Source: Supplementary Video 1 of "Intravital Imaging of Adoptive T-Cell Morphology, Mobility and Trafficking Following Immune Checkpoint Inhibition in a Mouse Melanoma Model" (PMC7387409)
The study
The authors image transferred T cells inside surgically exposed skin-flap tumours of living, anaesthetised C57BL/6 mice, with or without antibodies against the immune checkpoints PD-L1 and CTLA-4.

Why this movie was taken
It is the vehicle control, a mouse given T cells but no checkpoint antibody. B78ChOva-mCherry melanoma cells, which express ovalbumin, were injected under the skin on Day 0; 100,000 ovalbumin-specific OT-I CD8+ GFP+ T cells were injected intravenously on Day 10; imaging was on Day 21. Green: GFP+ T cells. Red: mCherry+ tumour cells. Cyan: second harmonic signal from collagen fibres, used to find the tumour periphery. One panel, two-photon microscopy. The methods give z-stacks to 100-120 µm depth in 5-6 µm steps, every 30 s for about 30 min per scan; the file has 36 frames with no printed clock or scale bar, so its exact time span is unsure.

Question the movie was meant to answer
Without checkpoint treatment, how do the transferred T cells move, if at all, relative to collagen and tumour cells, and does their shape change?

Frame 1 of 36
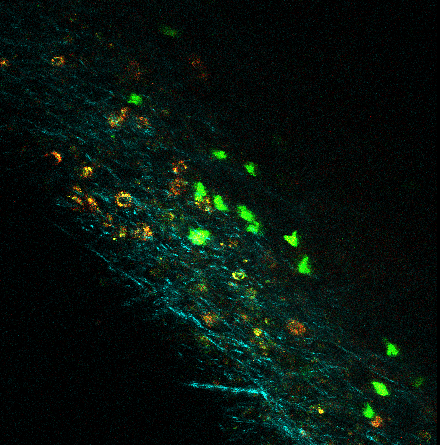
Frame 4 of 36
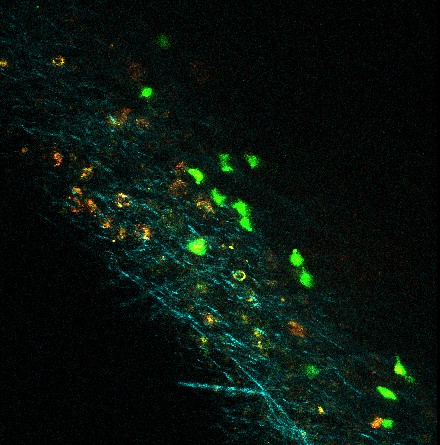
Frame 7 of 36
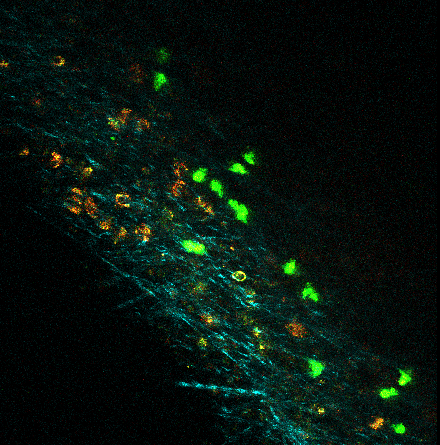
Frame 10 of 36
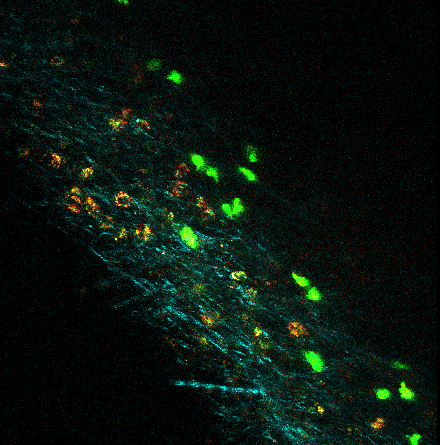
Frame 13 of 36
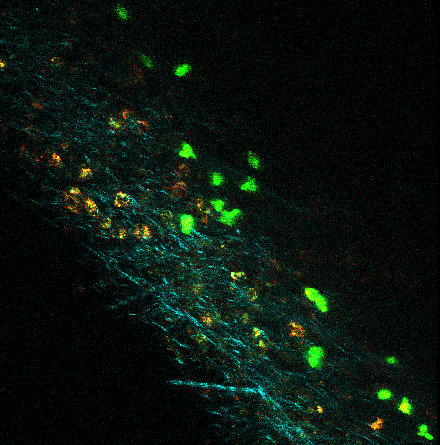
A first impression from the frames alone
A few motile GFP+ T cells persistently carry red-channel signal while neighbours look GFP-only. Seen: the large central cell has a mottled interior with both signals throughout. The upper member of the pair (about frames 1-20) and one far-end cell (most clearly frames 13-36) also look two-channel, and the property seems to stay with the same cell as it moves. Similarly sized neighbours look GFP-only. Known: T cells can take membrane from targets (trogocytosis), and phagocytes can contain both T-cell and tumour material. Inference: these cells may have acquired mCherry+ material, or the large one may be a phagocyte that engulfed GFP+ material. Bleed-through from the brightest GFP cells, or an mCherry+ cell lying above or below, could also explain it.

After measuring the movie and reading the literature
Yellow T cells mostly reflect overbright green signal
A few green T cells look yellow, but all 21 measurable T cells have some red, the redness rises with how overexposed the green is, and in the clearest example it comes and goes within a few frames, so green light leaking into the red detector is the likeliest, though unproven, cause.

What cannot be settled comes first: green is clipped in these files, there is no mCherry-free tumour among the movies, and a test confined to unclipped cell rims failed to run. The cause of the yellow colour is therefore inferred.

The first reader saw a few motile green T cells that also look red and suggested captured tumour material. Those cells exist: the far-end cell, the large central cell and the upper pair member stand out in the red channel, with core red about 151-186, 106 and 81.

Two parts of the description fail. The neighbours are not GFP-only: 21 of 21 usable tracks have red, graded down to 25. And the red is not steady in two of the three named cells. The far-end cell starts at 36, reaches 177 by frame 13, drops from 214 to 37 between frames 26 and 28 and returns to 207 by frame 30. The upper pair cell's red fades as its green fades. The central cell stays red, and also stays overexposed.

Across cells, red follows green clipping: rho 0.85 here, 0.91 and 0.87 in the treated movies. All six tracks above red 80 are almost fully clipped, though some fully clipped tracks are less red. Tumour-like cells, by contrast, give red near 150 at green near 105. GFP light leaking into the 607/70 red detector would explain this; the text searched mentions no unmixing.

Several measurements cut the other way. The far-end cell is redder than equally clipped cells in 4 of 8 frames tested, and no redder in the other 4. In late frames it is also redder at green 200-250 and lies off the estimated red-green curve. In frame 28 its red gathers at the trailing tip. Edge steepness, meant as an independent gauge of green brightness, was mostly not significant. The central cell's red does not follow its clipping. A thick bright tail and hidden green brightness could produce these, but so could a pocket of red material. I put spill-over at about 70% and uptake at about 15%, with tumour cargo shown at the tail of this one cell at about 8%.

The paper prints yellow T cells in Figure 4B, one panel labelled 'Attack', with no dual-colour claim found in the text. Transfer of melanoma membrane to T cells is already known. What is seen is a graded red signal tied to overexposed green; uptake remains untested.

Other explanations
(a) mCherry+ material taken up by a T cell: about 15%, chiefly for the far-end cell. For: items 2, 3 and 7 above; OT-I cells recognise this tumour. Against: at frames 1, 2, 3 and 28 its red is no higher than that of equally clipped cells; mostly volume-filling. No acquisition event was identified; not searched for systematically. (b) Central cell is a phagocyte with GFP+ debris, or overlapped cells: about 10% for that cell. For: area about 340 px against 96-206 for the other tracks listed; steady red. Against: moves and changes shape as one body; heavily clipped; mottling is what noisy red under clipped green would give (inference). (c) mCherry+ cell above or below: under 5% for the moving cells, since the red travels with them; likely locally for neighbours touching tumour cells. (d) Autofluorescence: under 5%, not testable here.

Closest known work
Nearest for the explanation: PMC3932518 (passages opened), two-photon tumour imaging in which every reporter has a footprint on all detectors and is unmixed; same problem, different tumour and fluorophores, corrected there. Nearest for the biology: PMC4324967 (passages opened), melanoma membrane fragments pass to cytotoxic T cells; not shown in the passages as live two-colour imaging in tissue. PMC9057587 (passages opened): CD8+ T cells in B16-OVA tumours acquire antigen-presenting-cell markers and peptide-MHC, by flow cytometry. PMC5173323 (opened, no match for the terms searched). PMC8151334 (title and abstract only): review of T-cell trogocytosis. Left as new: nothing established; only the unproven live transport of red material by one cell.

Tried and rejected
Latent-green estimate from clipped fraction: red rises with it in all three movies, uninformative near full clipping, and the late far-end cell lies off the curve. Edge steepness: mostly not significant per track, so not used as support. One script gave no output (rerun as 32). Unclipped-rim ratio test: error, then no usable tracks; nothing concluded. Tracker swaps where T cells touch (pair near frames 16-18; far-end cell relabelled at 22), handled by eye.

